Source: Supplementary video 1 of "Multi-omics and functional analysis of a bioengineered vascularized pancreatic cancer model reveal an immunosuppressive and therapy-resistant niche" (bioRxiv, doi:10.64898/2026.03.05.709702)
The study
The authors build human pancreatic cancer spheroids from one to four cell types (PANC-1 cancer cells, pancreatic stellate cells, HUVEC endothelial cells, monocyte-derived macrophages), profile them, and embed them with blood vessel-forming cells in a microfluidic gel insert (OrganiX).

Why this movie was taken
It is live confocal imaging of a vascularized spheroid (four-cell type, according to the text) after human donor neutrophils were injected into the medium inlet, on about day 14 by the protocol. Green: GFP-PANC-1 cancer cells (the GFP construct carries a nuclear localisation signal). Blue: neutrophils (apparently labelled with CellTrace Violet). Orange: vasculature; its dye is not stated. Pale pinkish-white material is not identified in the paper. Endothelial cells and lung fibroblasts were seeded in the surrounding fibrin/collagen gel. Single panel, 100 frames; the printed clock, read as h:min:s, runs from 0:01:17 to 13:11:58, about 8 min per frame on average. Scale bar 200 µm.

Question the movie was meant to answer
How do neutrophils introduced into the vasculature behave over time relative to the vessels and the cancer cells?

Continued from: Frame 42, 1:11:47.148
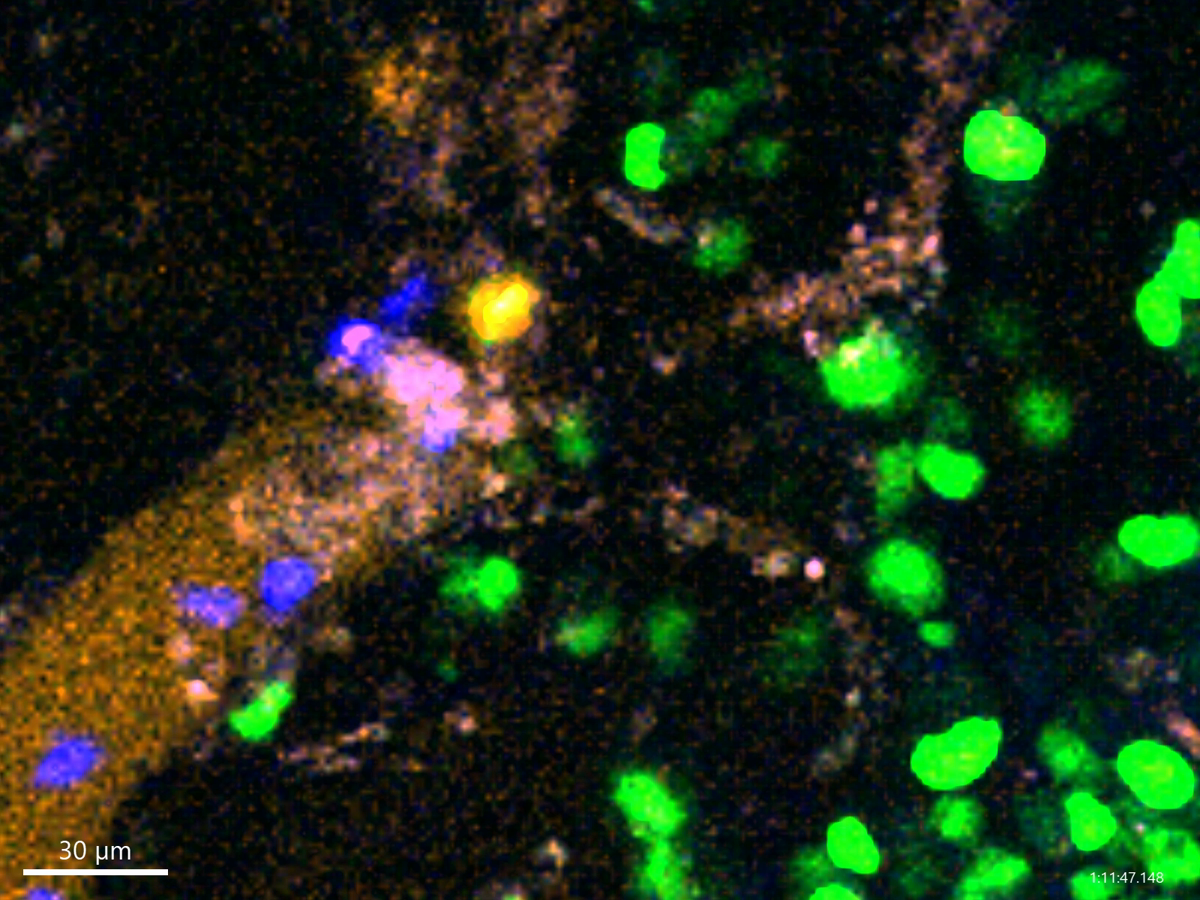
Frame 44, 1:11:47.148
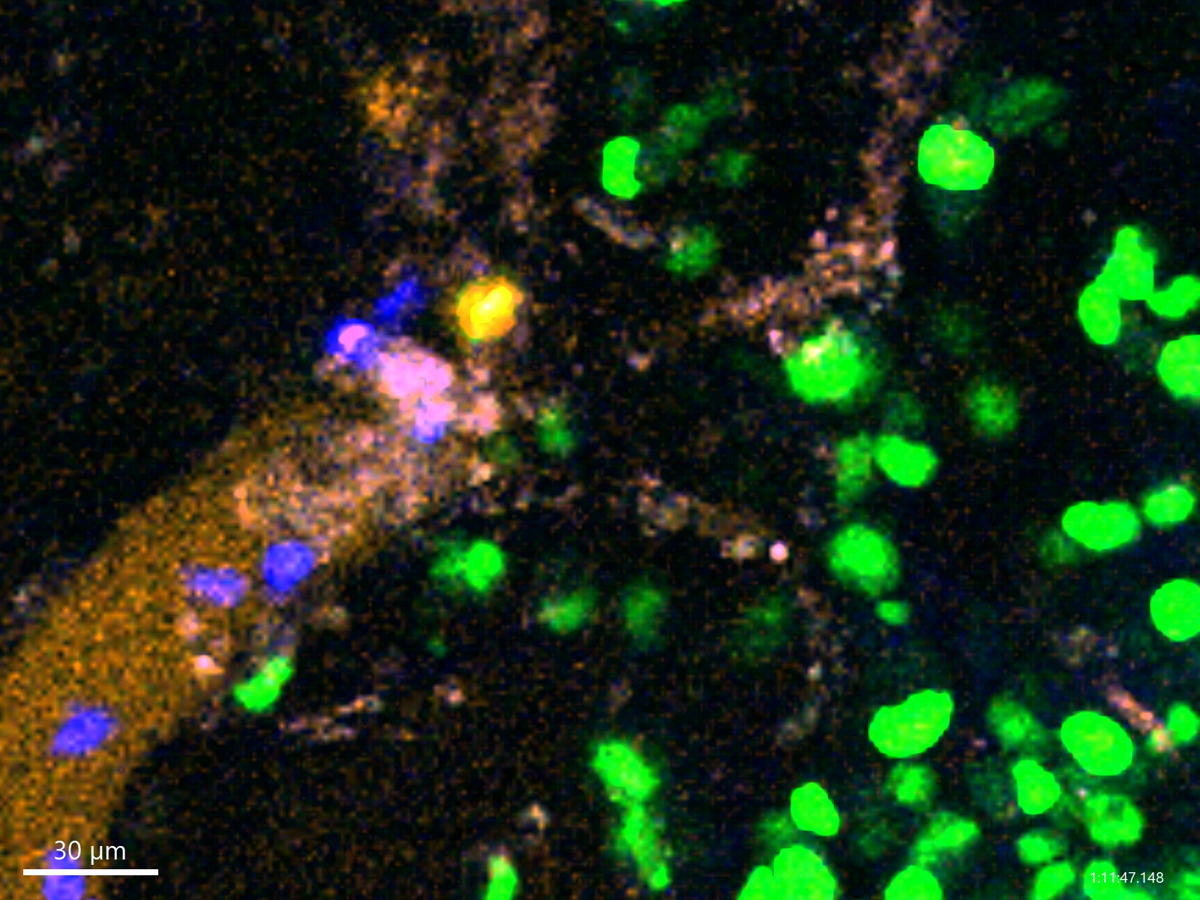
The system has not moved on: the clock is still at 1:11:47, and neutrophils, vessel and cancer nuclei keep the same relative positions as the view widens further. More cancer nuclei come into view without having migrated, and this interval adds no evidence on crawling, adhesion or vessel crossing.

The wider view takes in more of the tumour, and still no discrete neutrophil lies among its nuclei, only the faint violet haze that does not resolve into cells. Among the cancer cells, a narrow pale rod roughly 20 µm long ends against a small nucleus, where the signals overlap. It could be a fragment of a thin vessel, since endothelial cells were built into the spheroid as well as the gel, or a stromal cell process or debris. It has no visible link to the perfused curved vessel and carries no neutrophils, so nothing yet shows a vascular path by which they could enter here.

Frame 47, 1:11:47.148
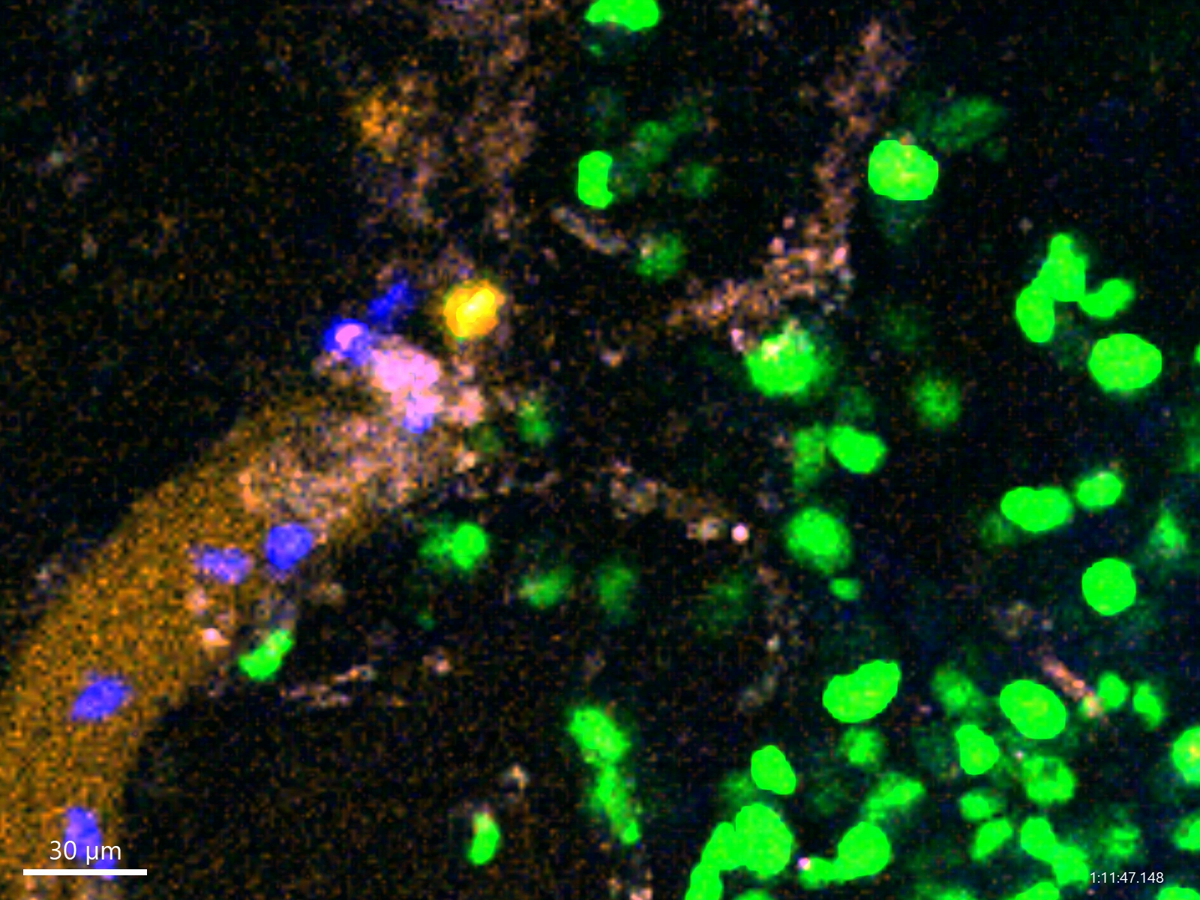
The system has not moved on: the clock is still at 1:11:47, and neutrophils, vessel and cancer nuclei keep the same relative positions as the view widens. Nothing new can be said about crawling or vessel crossing over time.

Further back in the curved vessel, a neutrophil signal now fully in view is drawn out and appears to continue into a second patch. It could be one stretched cell, as crawling neutrophils often are, or two touching cells.

In the tumour, a pale violet-tinged speck about 3 µm wide touches a cancer nucleus. It is too small for a whole neutrophil, so it is more likely debris or a cell fragment, and no discrete neutrophil lies among these nuclei. Another cancer nucleus, just entering view and far from the neutrophils, also seems to overlap vessel-channel signal. If so, that double signal does not depend on neutrophil contact, though dye uptake, autofluorescence and overlap in depth all remain possible.

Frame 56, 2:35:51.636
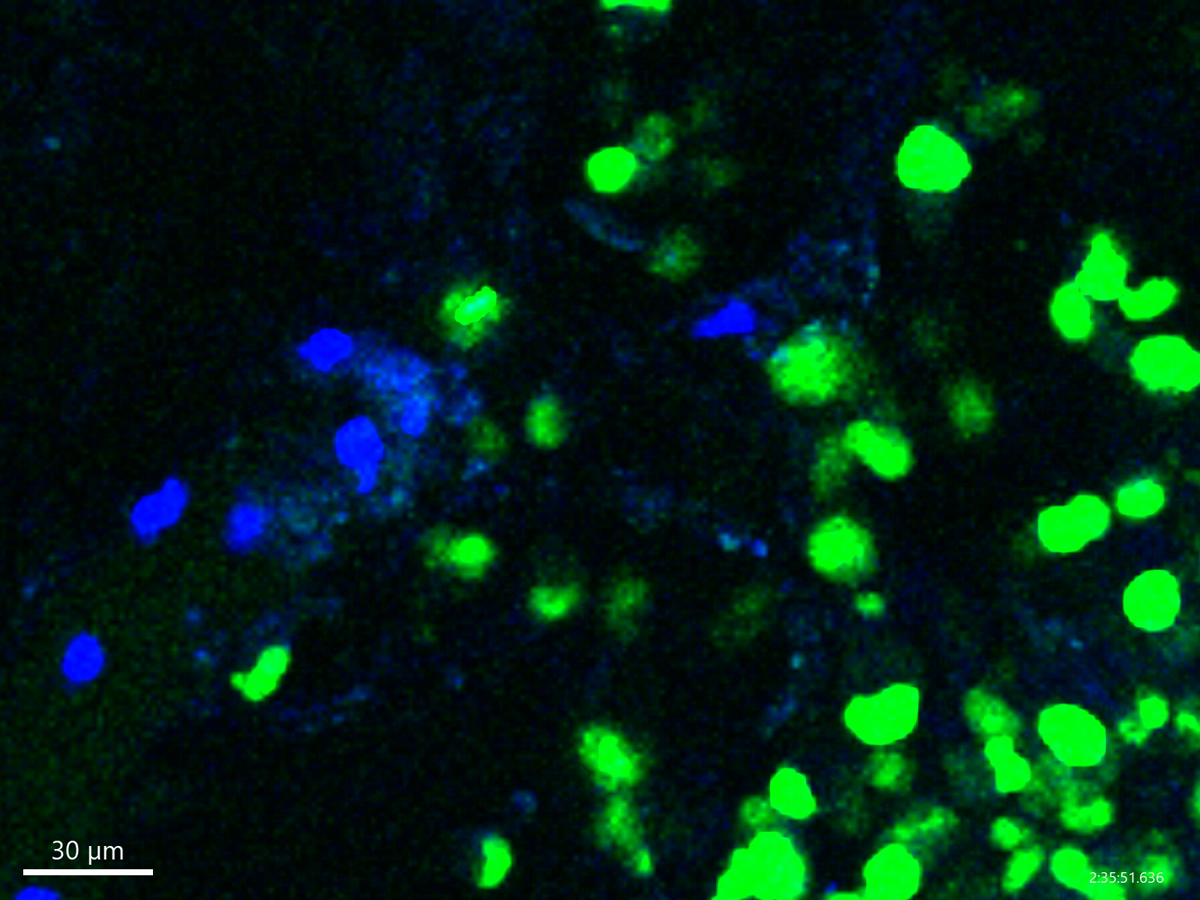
Neutrophils keep making excursions beyond the vessel's tumour-facing end. At 1:19 one lies about 30 µm out in the gel. At 2:20 one lies against an outlying cancer nucleus past that end and another further along the granular track; at 2:35 one elongated neutrophil lies on the track beside the pale-grained cancer cell, the place one visited at 0:18. If either is the same cell, it covered about 50 µm in 15 minutes, roughly 3 µm/min. In another gel model, PANC-1 spheroids attract neutrophil-like cells that average about 2 µm/min and peak near 6 [PMC11187156], so crawling is plausible, but identities cannot be traced and no exit from the vessel was seen.

One neutrophil stays at the vessel's end throughout, probably adhered or held, while others rearrange behind it. None is discrete among the denser nuclei, which keep their arrangement.

The vessel signal vanishes everywhere at once at 1:19, so this is an imaging change, not vessel collapse. The pale material persists as bluish signal, so it emits in several channels, which fits autofluorescent debris. The double-labelled cancer cell also keeps a bluish patch, making autofluorescence somewhat likelier than vascular dye uptake alone.

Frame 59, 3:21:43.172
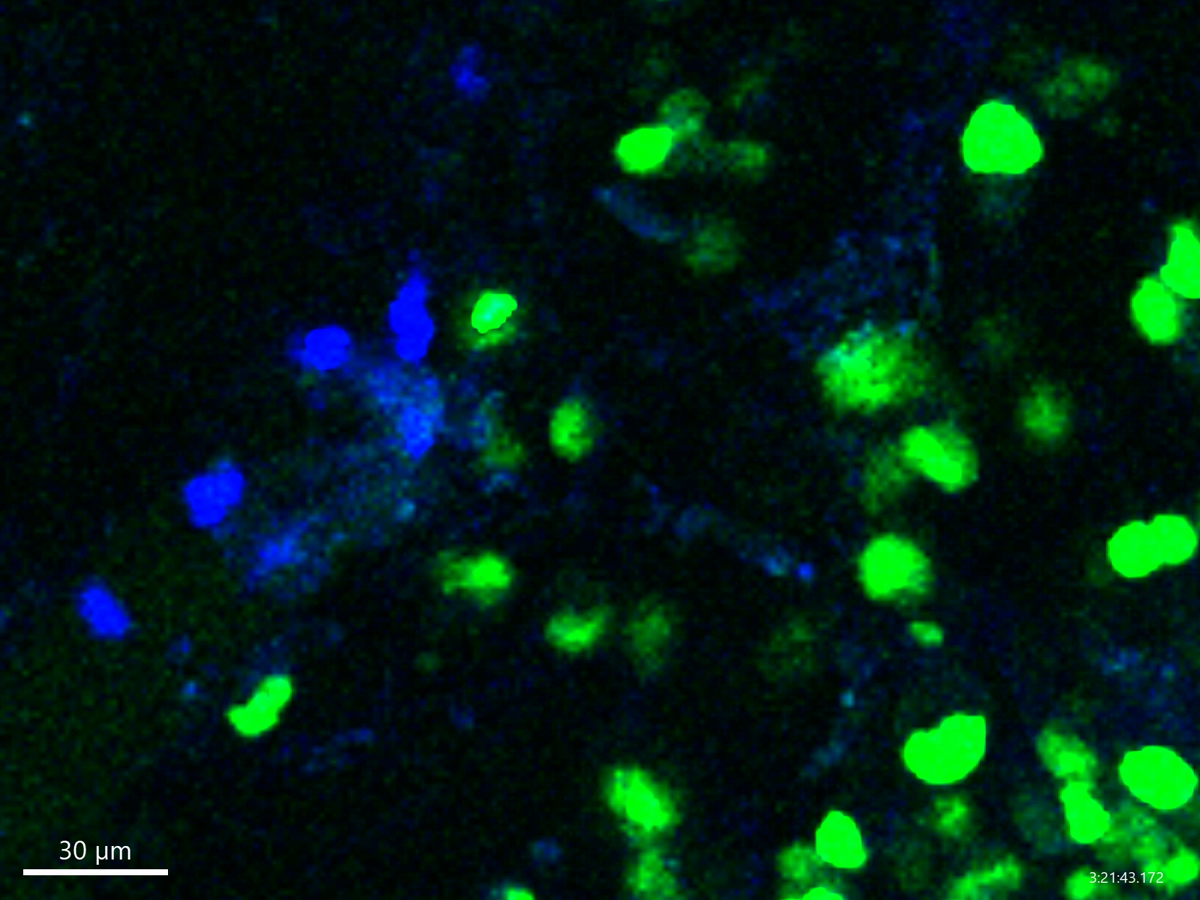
The neutrophils remain very mobile around the vessel's tumour-facing end, but they still do not advance together into the tumour. The one on the granular track is gone by 2:51 and none replaces it, so that visit was brief, although it may simply have left the imaged depth.

At 2:51 a dim neutrophil lies about 20 µm from the double-labelled cancer cell, and at 3:06 an elongated one spans the pale material. By 3:21 one is drawn out to roughly 20 µm and lies only micrometres from that cancer cell's nucleus. If it is the same cell, crawling out into the gel is likely. Meanwhile the cancer cell's GFP area falls by about a third, while neighbouring nuclei change less. It may be condensing, as dying nuclei do, or turning out of the imaged plane; no neutrophil visibly touches it at these times.

A fainter neutrophil also appears some 70 µm from the held one, off to the side of the dense nuclei, suggesting search in several directions. The held neutrophil barely moves, while those in the vessel rearrange.

A faint haze in the GFP channel still follows the vessel, probably dye bleed-through, supporting its persistence. The other cancer nuclei keep their arrangement.

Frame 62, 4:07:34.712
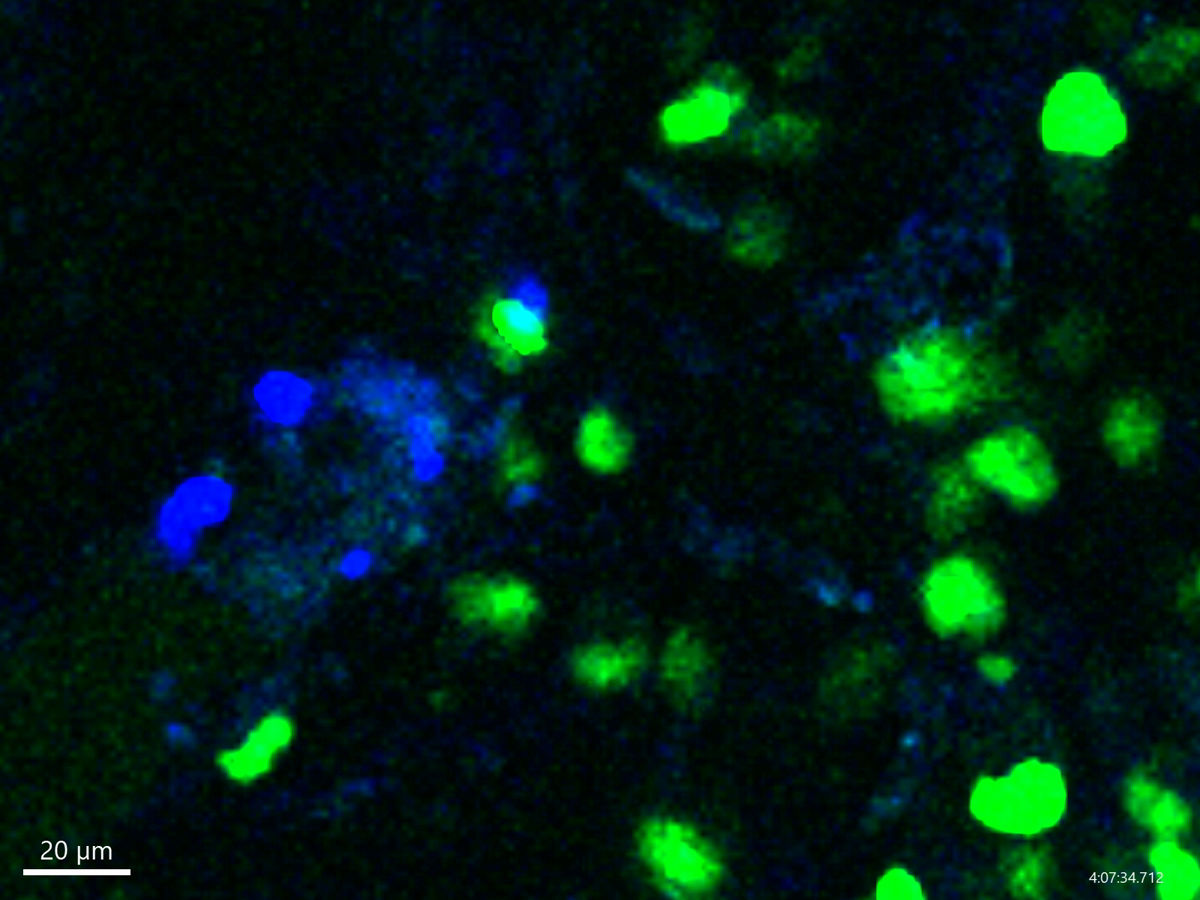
A neutrophil again reaches the double-labelled cancer cell, which neutrophils had already touched between 0:18 and 0:38. At 3:37 the elongated neutrophil has drawn back about 5 µm and become more compact and irregular; the 3:52 image repeats this one, so no pause can be read from it. At 3:37 the cancer cell's GFP signal is also at its smallest so far, about half its 2:35 area. By 4:07 the elongated neutrophil is gone and one abuts and partly overlaps that cancer nucleus, whose outline is broader again. If it is the same neutrophil, it crawled roughly 25 µm out from the vessel's end. Retreat then approach fits local searching, perhaps drawn by a damaged cell. The brighter overlap could be contact, uptake or stacking in depth, and one time point shows no killing.

Others do not join it: the neutrophil held at the vessel's end keeps its size and shifts only about 10 µm back along the vessel. A two-lobed signal further back could be one stretched cell or two touching, and a spot about 6 µm across in the pale material could be a fragment.

The fainter side cell has gone by 3:37, so its search was brief or out of focus. None is discrete among the denser nuclei, which keep their arrangement.

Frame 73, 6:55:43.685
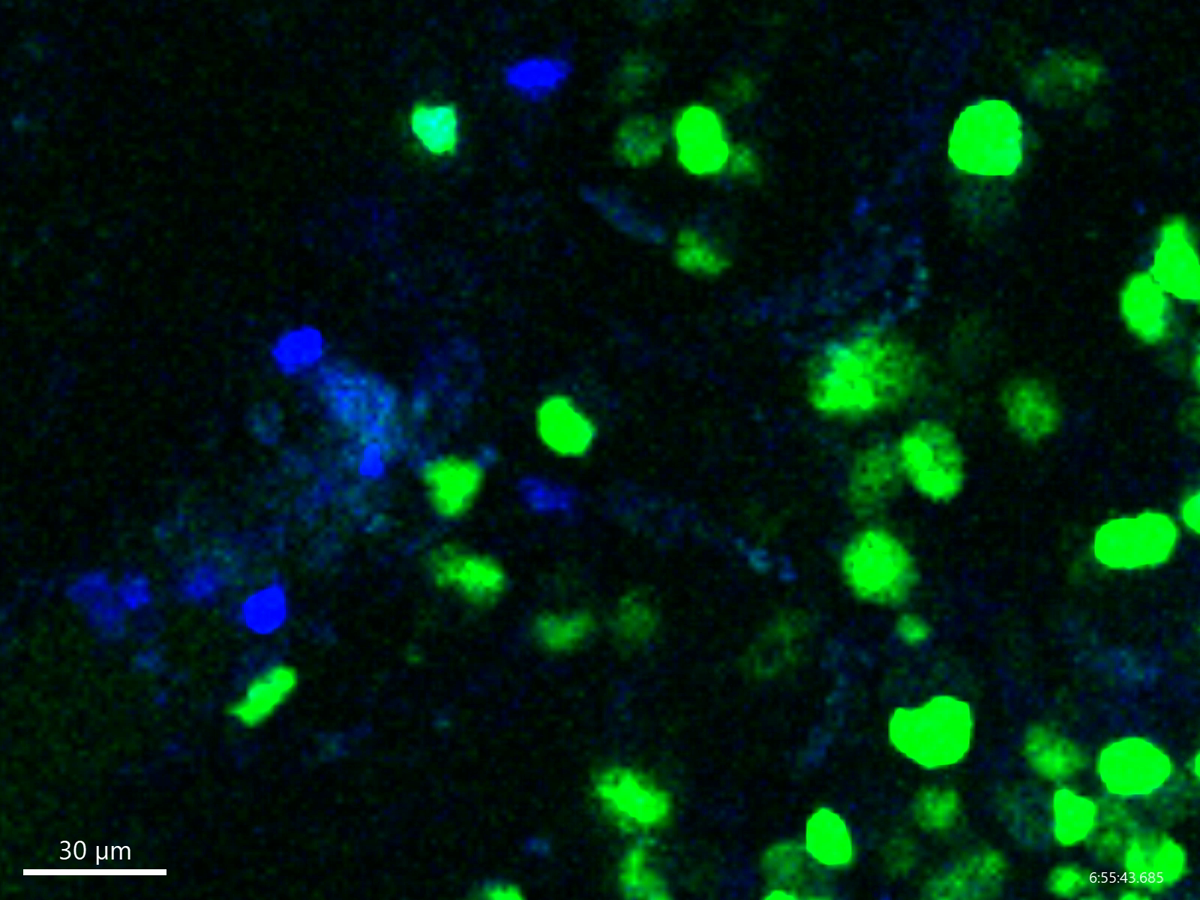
The double-labelled cancer cell has become mobile, with a neutrophil at its edge. It jumps about 27 µm between 4:07 and 4:22, then moves sideways, back and out again, covering nearly 80 µm by 5:24 but ending only about 40 µm from its start, while neighbouring nuclei hold still. A neutrophil-channel signal adjoins it in every image from 4:07 to 5:39, although on different sides, and is no longer separate at 5:54, when the cell has stopped. Steps of up to 1.8 µm/min with changes of direction resemble neutrophil crawling more than PANC-1 migration. It may be a loosened or dying cell dragged or carried by a neutrophil or an unseen phagocyte; independent migration is also possible. The bluish overlap now fills more of its nucleus, fitting uptake or growing autofluorescence, but not proving killing.

At 5:54 an elongated neutrophil is back on the granular branch, among outlying cancer nuclei. Signals follow about 50 µm closer to the vessel at 6:09, beside the outlying nuclei at 6:25, and by 6:55 some 24 µm from the double-labelled cell. A single roaming cell could explain all three. Others visit a second granular track nearer the vessel, while two stay near the vessel's end. None enters the denser nuclei.

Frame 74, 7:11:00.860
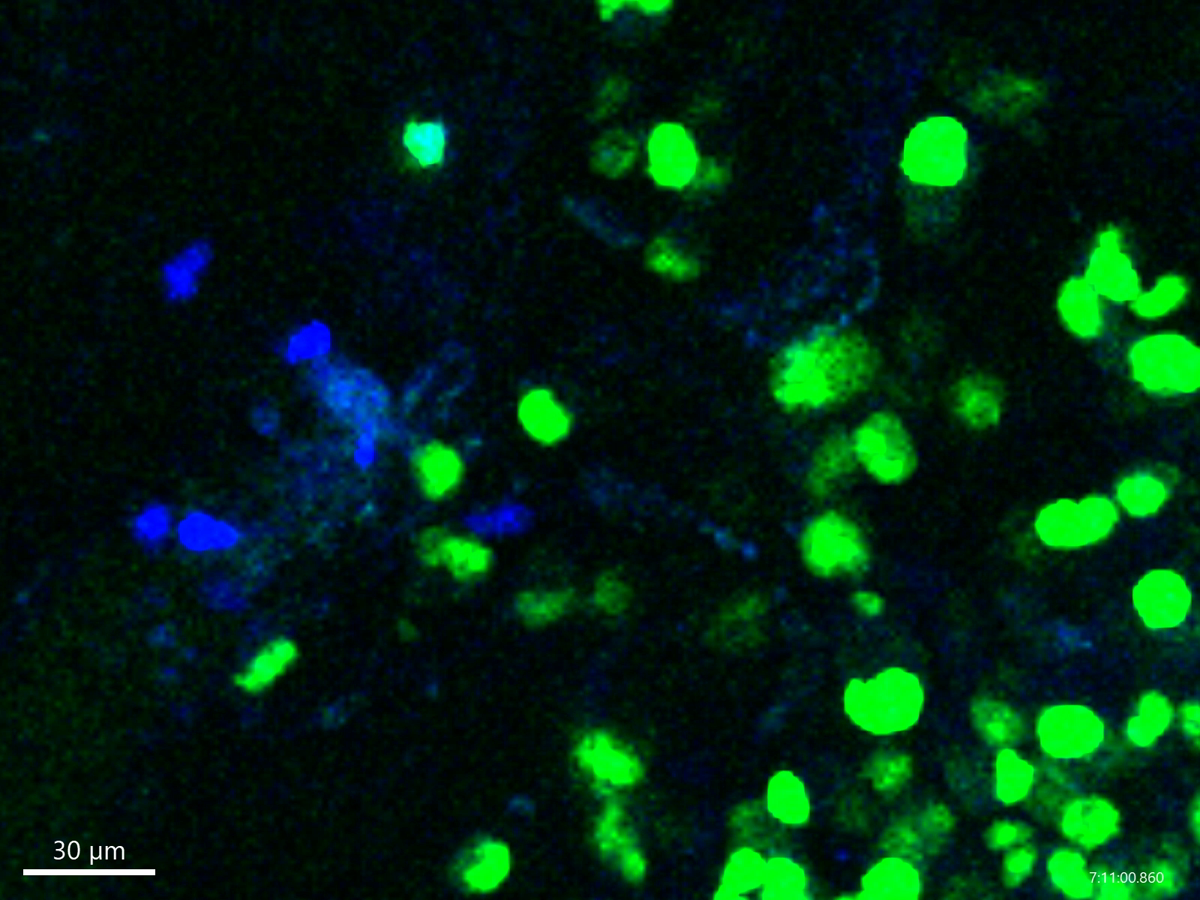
The neutrophils keep searching around the vessel's tumour-facing end, and this interval carries them no deeper into the tumour. The one at the vessel-side end of the granular track brightens, elongates and, if it is the same cell, shifts about 11 µm back toward the vessel. It now lies within micrometres of a cancer nucleus, so cell contact is possible but unproven.

The neutrophil about 24 µm from the double-labelled cancer cell is gone, and another appears some 30 µm from the vessel's end, on the side away from the tumour. A single cell would have had to crawl nearly 90 µm in 15 minutes, possible but fast, so separate cells moving through the imaged depth are likelier. Such scattered positions fit local search better than a strong shared pull into the tumour.

Two neutrophils stay at the pale material, probably adhered or trapped, while those further back rearrange by roughly 10–20 µm. The double-labelled cell and the other cancer nuclei hold still, with no sign of new damage.

